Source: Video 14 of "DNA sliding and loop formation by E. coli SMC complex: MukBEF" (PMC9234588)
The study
The author uses single-molecule TIRF microscopy with purified proteins, not cells, to examine how MukB and its partners MukE and MukF interact with DNA, with or without ATP.

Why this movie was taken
The printed labels point to the experiments with MukB EQ, a mutant that can bind but cannot hydrolyse ATP. In these, 48.5 kbp lambda DNA is tethered by both ends to a PEG-coated surface, and proteins with ATP-Mg are flowed in. Left panel, labelled DNA channel: DNA, presumably stained with Sytox orange as in the methods. Right panel, labelled Cy5-MukB EQ: the Cy5-labelled mutant protein; the two panels are presumably the same field. The file number does not match the text's video numbering, so it is unsure whether MukF here is full-length or a truncated monomeric form (MonoMukF), and the exact buffer and flow are unconfirmed. The text describes 150 mM NaCl and about 1 pN of applied force for both versions. No clock or scale bar is visible in the frames shown; the frame interval is unknown.

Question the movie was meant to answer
How do the tethered DNA molecules and the labelled MukB EQ behave over time under these conditions?

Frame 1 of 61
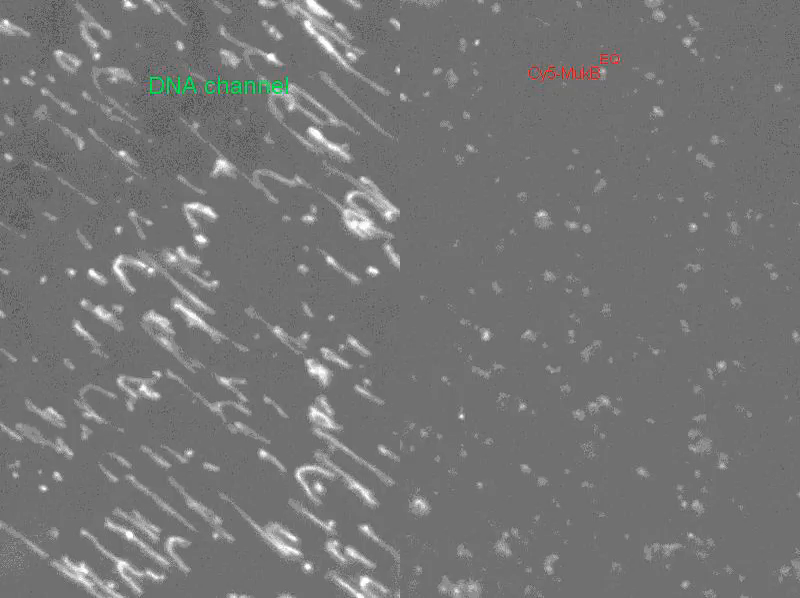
This is a reconstituted chromosome-organising machine already sitting on its DNA. MukB is E. coli's SMC protein: its long coiled coils pair at a hinge, and its ATPase heads are joined by the kleisin MukF with MukE attached. ATP binding brings the heads together and hydrolysis releases them, a cycle thought to let the complex load onto DNA and reshape it. The EQ mutant binds ATP but hydrolyses it poorly, and in cells it still forms clusters on the chromosome (PMC4738335). The experiment asks whether that ATP-held state is enough to hold, bridge or compact DNA.

At this moment many lambda DNA molecules are still extended. Long, parallel strands share one axis, and several bow into arches pointing the same way, as expected when flow pushes on a slack molecule anchored at both ends. Some straight strands may be held by only one end. Compact bright DNA masses are present, but one frame cannot separate protein-driven condensation from overlapping or poorly stretched molecules.

Cy5-MukB EQ sits on this DNA as discrete spots. Once the constant offset between the two panels is allowed for, about 86% of the spots fall on DNA, against about one in five by chance. They dot extended strands, arches and compact points, including one inside the arch on the right. A few large clusters lie off the DNA, probably on the surface.

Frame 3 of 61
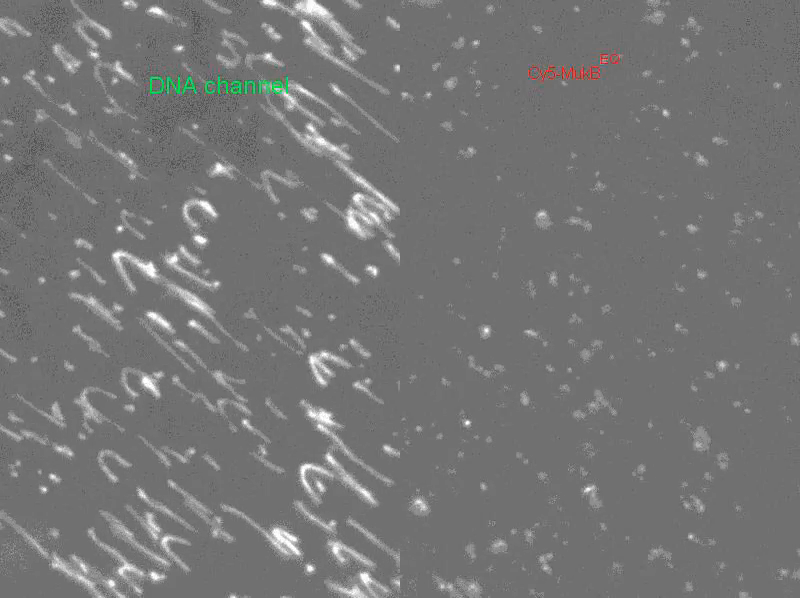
The DNA is still flexible and mobile, with no net compaction over these frames, although MukB EQ is bound to it. The tethered molecules keep changing shape between pinned points: toward the lower middle of the DNA field, short strands give way to a bent loop that opens into a clear arch, and a dense mass on the right spreads into separate, splayed arms. At least that mass was therefore slack or overlapping DNA rather than a stably condensed clump. The arches still bow the same way, which fits flow pushing on slack DNA while thermal motion reshapes it. The bound protein has not locked these molecules into fixed shapes.

Cy5-MukB EQ spots shift with the DNA beneath them, so they are riding the molecules and not merely stuck to the glass. The new arch keeps a spot at one foot as it forms. A much larger protein body lies over a DNA clump near the bottom in one frame and over nearly bare surface in the next, so it is probably an aggregate drifting past. A few other large clusters hold still off the DNA, probably on the surface.

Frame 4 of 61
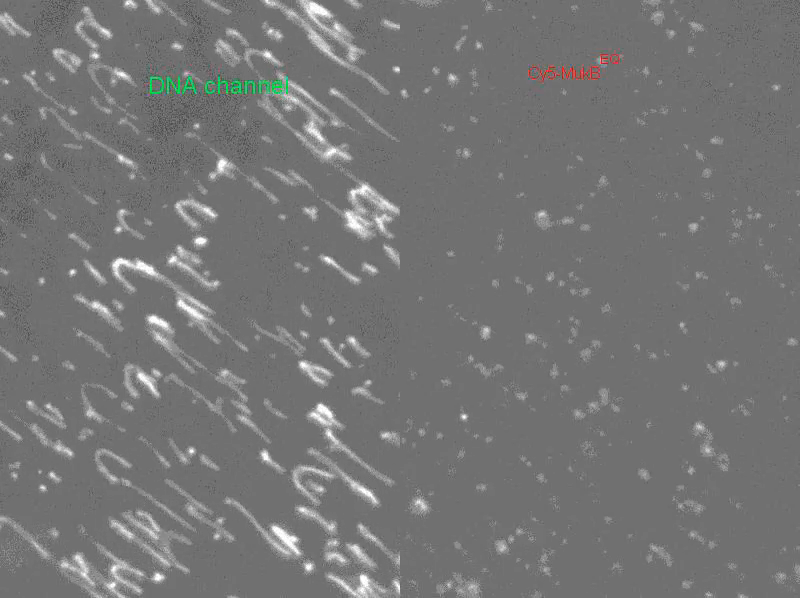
The DNA is still fluctuating rather than compacting, with changes running in both directions. One arch near the lower centre widens, and a sharply bent strand above it rounds into a smooth curve. Meanwhile, a splayed three-armed cluster on the right draws into a narrower two-armed V, and a zigzag molecule higher up flattens into nearly straight strands. Many bends stay in about the same places, so the anchors hold while the slack between them moves. This is what thermal motion and flow would do to loosely tethered DNA. The narrowing V could reflect MukB EQ bridging its arms, but little Cy5 signal lies on it, and chance overlap explains it equally well unless the contact persists.

The large protein body has gone, as a drifting aggregate would. A Cy5-MukB EQ patch on the right splits into a short chain of spots. It lies on the dense DNA mass below the V, which is drawing together into a tighter block with a DNA strand beside it, so the protein rearranges along with its DNA. On extended strands the protein sits as separate dots rather than a continuous coat.

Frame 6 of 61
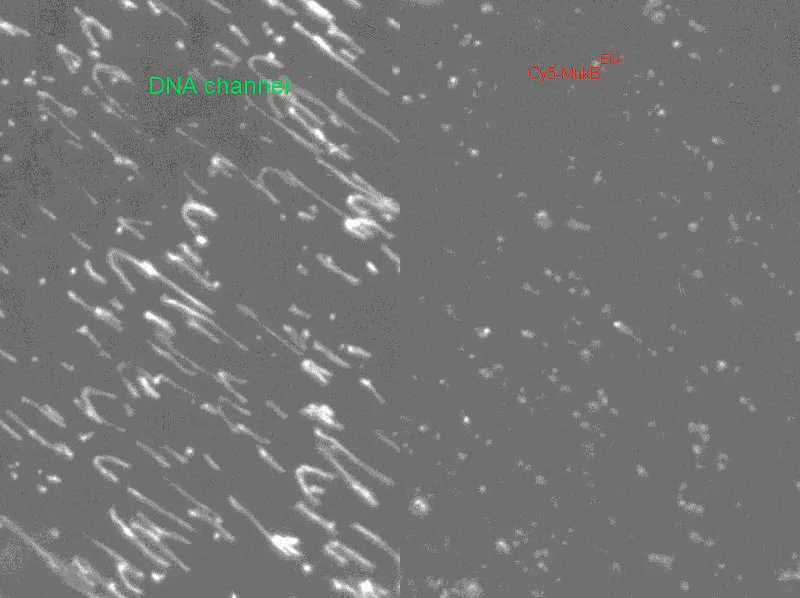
The DNA is still exploring its slack, with no persistent folding by the MukB EQ it carries. In the upper right of the DNA field, faint, nearly straight strands bow out into a broad arch, as tethered DNA would when flow and thermal motion redistribute its slack. The V-shaped molecule on the right rounds into an open arch, then draws into a short, dense block. That brief opening argues against a stable MukB EQ bridge holding its arms together. Lower left, a hook that seemed continuous with a long strand now separates from it, so these were probably two overlapping molecules, although a DNA break or a segment leaving the TIRF excitation layer is possible. A Cy5-MukB EQ spot stays on the hook's foot as the strand leaves, so it is bound to the hook and does not hold the two together.

One new bright Cy5 body with a tail appears near the centre of the protein field, aligned with the flow axis. DNA signal appears at the matching place, where the frame before had almost none. It could be a protein-DNA aggregate drifting past, or a loose DNA segment swinging through; one appearance cannot show binding or sliding.

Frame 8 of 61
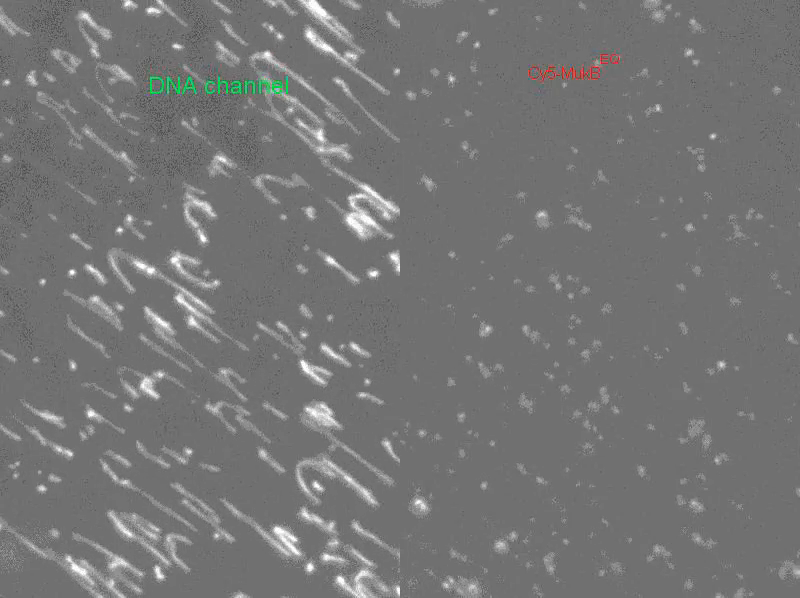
The DNA masses keep reopening, so bound MukB EQ still shows no sign of locking the DNA into a condensed state. The short, dense block on the right loosens into a U, then narrows to a V again, and a bright clump near the bottom opens into a hairpin with separate limbs. Slack tethered DNA would do this as thermal motion and flow move its arms apart and together. The clump opens although Cy5-MukB EQ lies on it, so protein on a fold is not enough to keep it closed. The mass between them stays compact while its outline spreads, and it carries several Cy5 spots, making it a better candidate for lasting contact, though tangled molecules fit equally well.

At lower left, the hook again appears continuous with the long strand, which makes a break unlikely and leaves my two-molecule reading uncertain. Just below the compact mass, an arch now seems to join a straight strand, probably by crossing it.

The tailed Cy5 body has vanished together with its DNA signal, so it was something passing rather than protein settling on an anchored strand. The compact point inside the arch keeps its Cy5 spot while the arch around it moves.

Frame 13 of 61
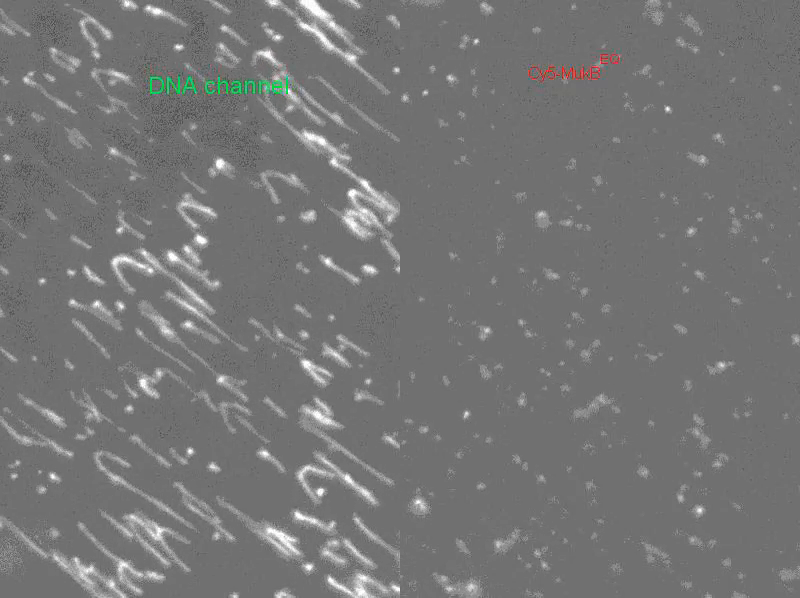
The DNA remains reversibly flexible, and the best candidate for a MukB EQ-held contact has weakened. The compact mass on the right tightens briefly into a short block, then loosens until separate arms show at its edge, as slack or overlapping strands would, although several Cy5-MukB EQ spots remain on it. The arch just below pulls clear of the straight strand it seemed to join, supporting a crossing rather than a bridge. The V above opens into an arch and narrows again, so its arms are not stably held either.

At lower left, the hook separates from the long strand for several frames and then appears joined to it again. This could be two molecules repeatedly overlapping, or one molecule whose middle leaves the TIRF layer. The Cy5 spot stays on the hook's foot throughout, and the dots on the long strand keep their places along it, with no sign of sliding.

An elongated Cy5 patch appears near the centre of the protein field, but it slants across the DNA axis over clusters that stay fixed beside a strand, so it is probably neighbouring spots rather than protein spread along one molecule. Most other spots lie on DNA and move with it.

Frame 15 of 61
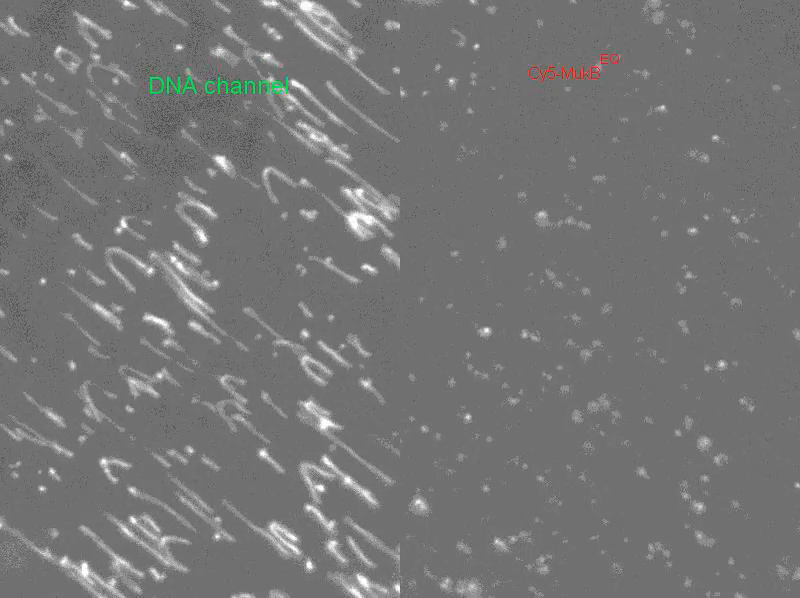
The DNA still folds and reopens faster than any lasting MukB EQ contact would allow. Near the bottom of the DNA field, a hairpin draws into a compact bright clump and, one frame later, opens into a U with two separate limbs. Cy5-MukB EQ is on this molecule in both states, so bound protein does not keep it folded. The V on the right likewise rounds into an open loop. Such quick reversals are expected of slack DNA moved by flow and thermal motion, although weak, short-lived bridges cannot be excluded. The dense mass below that loop stays together but shifts its brightest part to one end, and its brightest Cy5 spot shifts with it, so this protein is carried by the DNA; tangling and lasting contact both remain possible.

At lower left, the hook separates from the long strand again and tightens into a V, while the strand's near end hardly moves in the last step. That favours two overlapping molecules.

The elongated Cy5-MukB EQ patch resolves into neighbouring spots, supporting a cluster rather than protein spread along DNA.

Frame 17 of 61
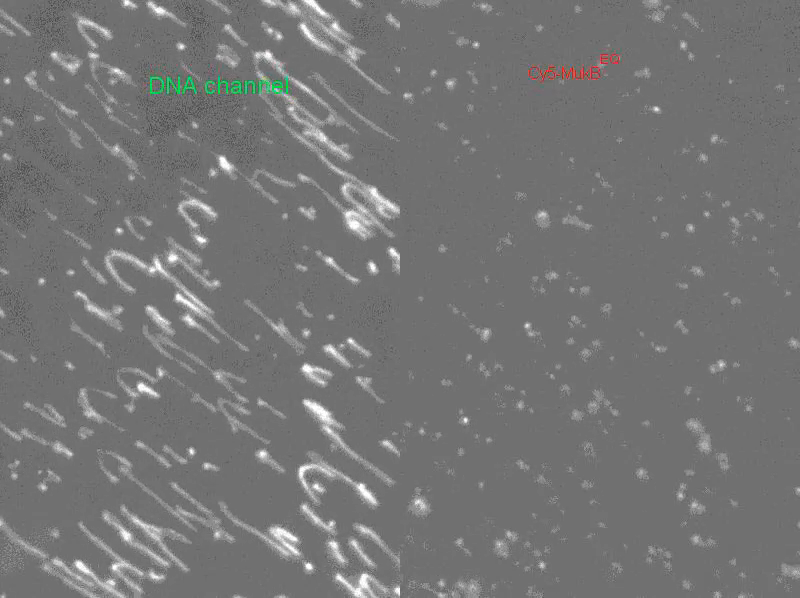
The DNA keeps redistributing its slack, and no fold is held long enough to point to MukB EQ locking it. Left of centre in the DNA field, a splayed molecule gathers into a bright arch, then reopens with a dense, Cy5-bearing segment beneath it. On the right, the open loop closes into a short, two-armed shape, and the dense mass below stretches along the DNA axis, more like slack or overlapping strands pulled by flow than a condensed core. The arch beneath meets its neighbouring straight strand again and stays joined for two frames. A weak bridge is possible, but their earlier separation favours crossing.

At lower left, the hook opens while the long strand's near end reaches toward it until they overlap. That end was therefore not a fixed anchor as I suggested, so one continuous molecule is again plausible.

A Cy5-MukB EQ cluster on the right lengthens at the same time. It lies on the dense mass and stretches along the same axis, so its spots are being drawn apart by the DNA they are bound to, rather than joined by new protein.

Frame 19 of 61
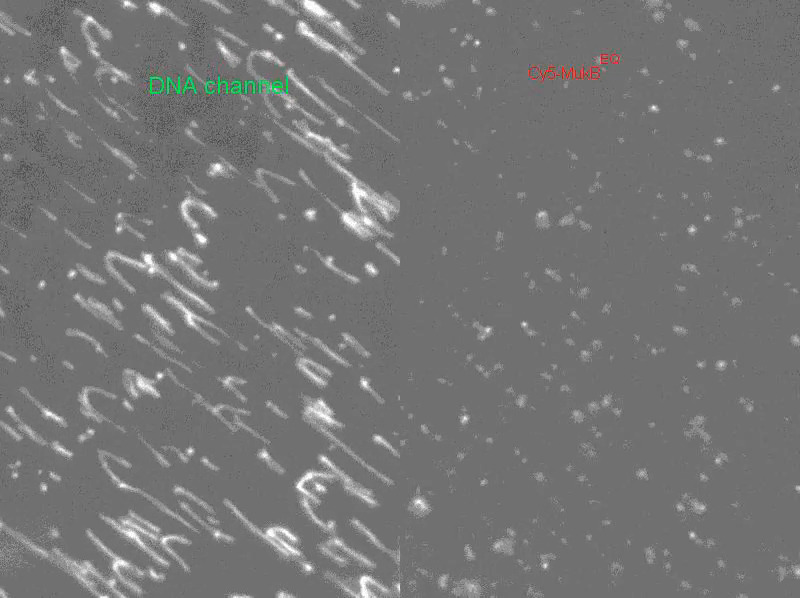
The DNA keeps swapping contacts, which argues against MukB EQ holding stable bridges here. On the right, the arch that had met its straight neighbour pulls clear by the end of the interval and now appears joined to a strand below it. Slack molecules that merely cross would trade partners this way, although a weak bridge that released is not excluded. The two-armed molecule above becomes a narrow hairpin with separate limbs, while the dense mass between them shortens and broadens, reversing its recent stretch. Left of centre, the reopened molecule gathers into a clump again, as it has before.

At lower left, the hook and long strand stay joined throughout, meeting at a sharp bend close to the Cy5 spot on the hook's foot. This strengthens the one-molecule reading, but persistent overlap remains possible, and the spot was there when the two were apart.

The lengthened Cy5-MukB EQ cluster resolves into spots and then shortens as the mass carrying it shortens, as DNA-bound protein would. Near the centre, neighbouring protein spots fade and return beside a steady one, consistent with blinking, repeated binding or DNA moving in and out of the excitation layer.

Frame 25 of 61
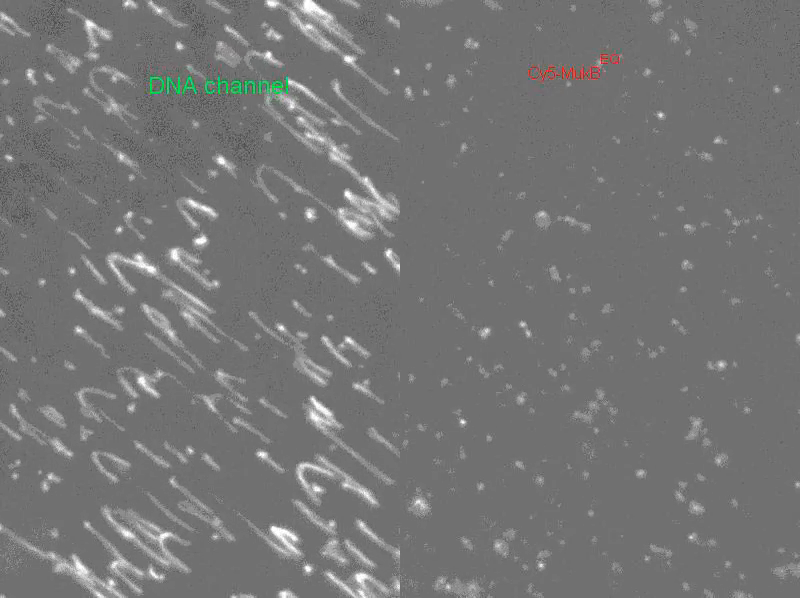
The DNA still has free slack to exchange, so the MukB EQ bound to it has not frozen its shape. In the upper right, a sharp V opens into a broad arch with one limb running toward the dense DNA at the field edge, where separate strands now show. Several Cy5-MukB EQ spots lie along that limb and move out with it, protein riding a molecule without folding it. On the right, the narrow hairpin rounds into a U, shrinks to a short block and lengthens again. The mass below it stays together but now shows separate limbs, favouring tangled or adjacent strands over a tightly condensed core.

The arch beneath loses its contact with the lower strand at once, then lies against its straight neighbour for several frames. The neighbour's tip carries a Cy5 spot, so a bridge is possible there, but the spot also stays on the tip when the two part, and repeated crossing remains simpler. At lower left, the hook rounds up and detaches from the long strand, weakening the one-molecule reading I had strengthened.

Several Cy5 clusters persist, while some spots near the centre fade. Bleaching, blinking or unbinding could each cause this.

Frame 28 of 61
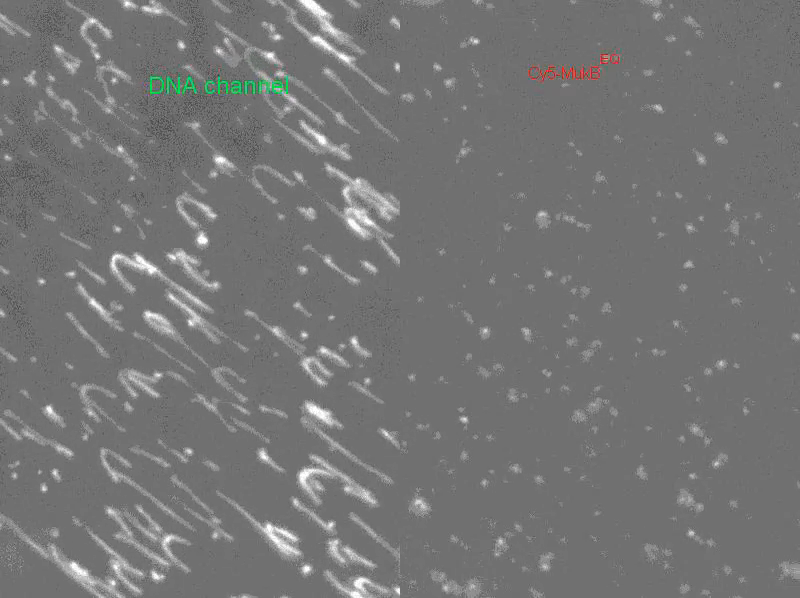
The DNA keeps folding and reopening without MukB EQ fixing its shape. At lower left, the detached hook sharpens as the long strand extends back toward it, and the two end as one continuous bent line. This rejoining makes one molecule with a mobile middle more plausible again, though repeated overlap still fits.

On the right, the molecule above the dense mass draws together and then opens into a U. The mass itself shows separate limbs for one frame before closing into a block, so its compact look is reversible. The arch beneath separates from its straight neighbour, then overlaps it again. Weak bridges could act this briefly, but slack DNA in flow needs none.

The largest Cy5-MukB EQ cluster stays put off the DNA, probably on the surface. The short chain beside it is different: it lies along the crown of a DNA hairpin and bends as the hairpin bends, so it is several complexes, or clusters of them, bound to one moving molecule. They decorate the bend without closing it.

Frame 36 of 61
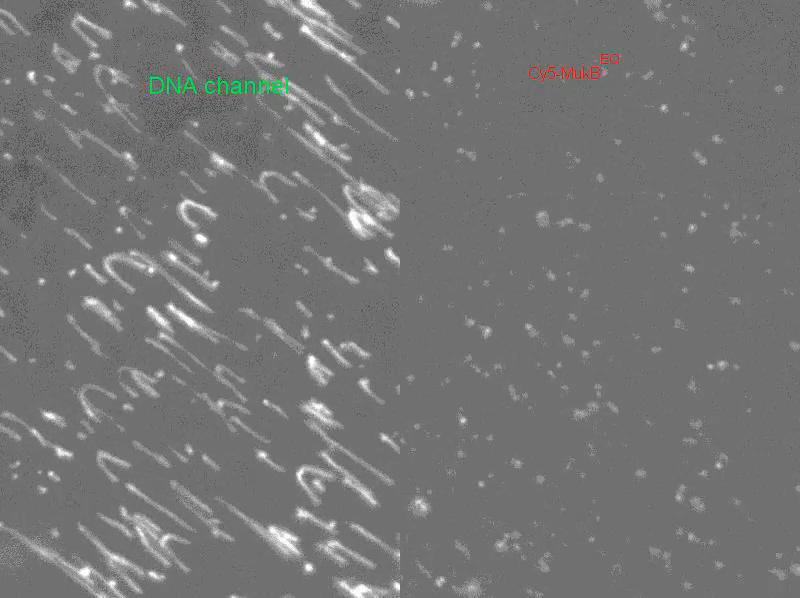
The DNA still makes and loses contacts freely, so MukB EQ is not holding these molecules in fixed folds. At lower left, the hook meets the long strand, separates for two frames, rejoins and parts again. Repeated switching in both directions cannot tell one molecule from two, so my lean toward one was too strong.

On the right, the arch also leaves its straight neighbour, rejoins for two frames and pulls clear. The U above tightens to a block, reopens, then shortens again, while the dense mass alternates between a compact core and splayed limbs. Thermal motion and flow acting on slack DNA could drive all of this.

Near the bottom, several separate strands draw into a loose bundle that stays crowded to the end. Cy5-MukB EQ spots lie on it, making it a new candidate for bridging, but its limbs remain distinguishable and its protein signal does not rise as they gather, so crowding or entanglement is equally likely.

The Cy5 signal is now fading across the field, from about 94% to 80% of its starting level, while the DNA stain holds steady. Spots on and off the DNA dim alike, which points to bleaching more than to release from DNA.

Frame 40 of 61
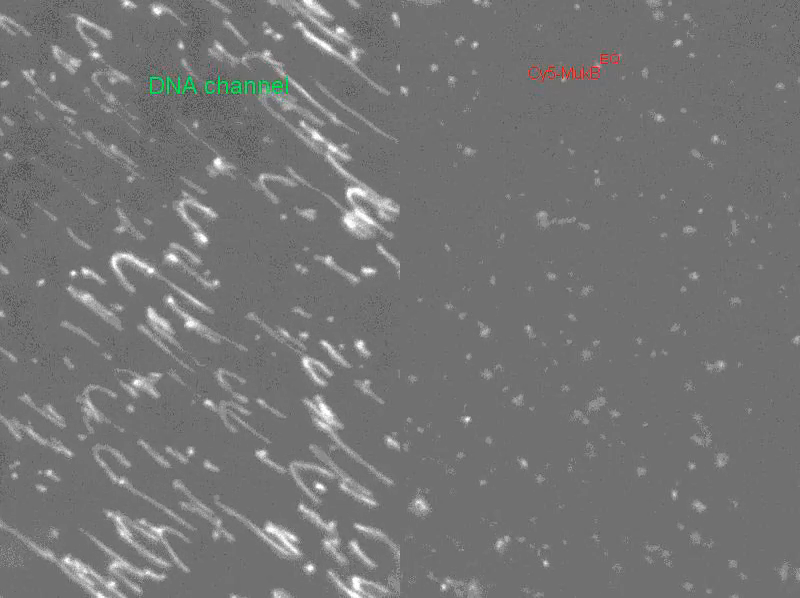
The DNA still moves freely enough to undo its folds, so MukB EQ binding is not turning into progressive compaction. The loose bundle near the bottom remains crowded, but its strands rearrange without drawing into a core. That persistence leaves weak bridging possible, though entangled or closely anchored neighbours would look the same.

Left of centre, the splayed molecule gathers into a clump, reopens within a frame and collapses again into a star-like shape, with Cy5-MukB EQ at its core. On the right, the short block above the dense mass opens into a U that lasts to the end, while the mass loosens and tightens without fully dispersing. At lower left, the hook joins the long strand, separates and rejoins, still not distinguishing one molecule from two.

The large Cy5-MukB EQ cluster persists off the DNA, and the chain beside it draws out into a faint line. That line follows the flattened crown of the hairpin carrying it, so the DNA is spreading its bound protein out. The overall Cy5 signal keeps declining, so bleaching probably also makes the line faint.

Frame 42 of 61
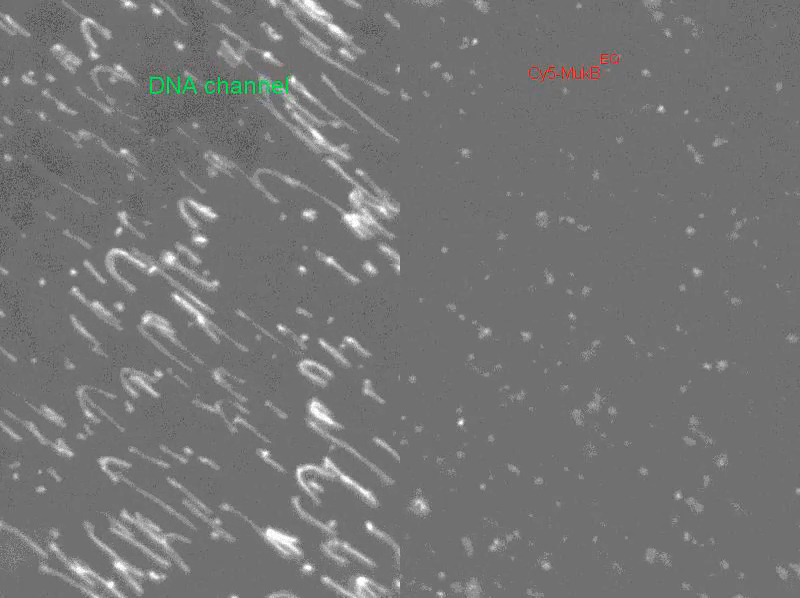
The crowded DNA near the bottom is coming apart into separate strands, which weakens my best remaining candidate for MukB EQ bridging. Its crossing strands separate around an arch, then lie nearly parallel with visible gaps, as neighbouring slack molecules would if flow and thermal motion were simply moving them. Cy5-MukB EQ spots remain on the separated strands, so the protein stayed bound while the contacts came undone; a bridge that released one partner is still possible. Left of centre, the star-like clump keeps its core for one frame and then opens into an arch with distinct limbs, so that collapse was reversible too.

Contacts also form: on the right, the arch rejoins its straight neighbour at the neighbour's Cy5-bearing tip, while the dense mass above it draws from splayed arms into a tighter shape. Both have reversed before. The lower-left hook stays close to its long strand, which resolves nothing new.

The Cy5 line beside the large cluster breaks up and regroups as separate spots on the reshaping hairpin, with little change in its total signal. This is bound protein being rearranged by its DNA more than protein leaving and rebinding.

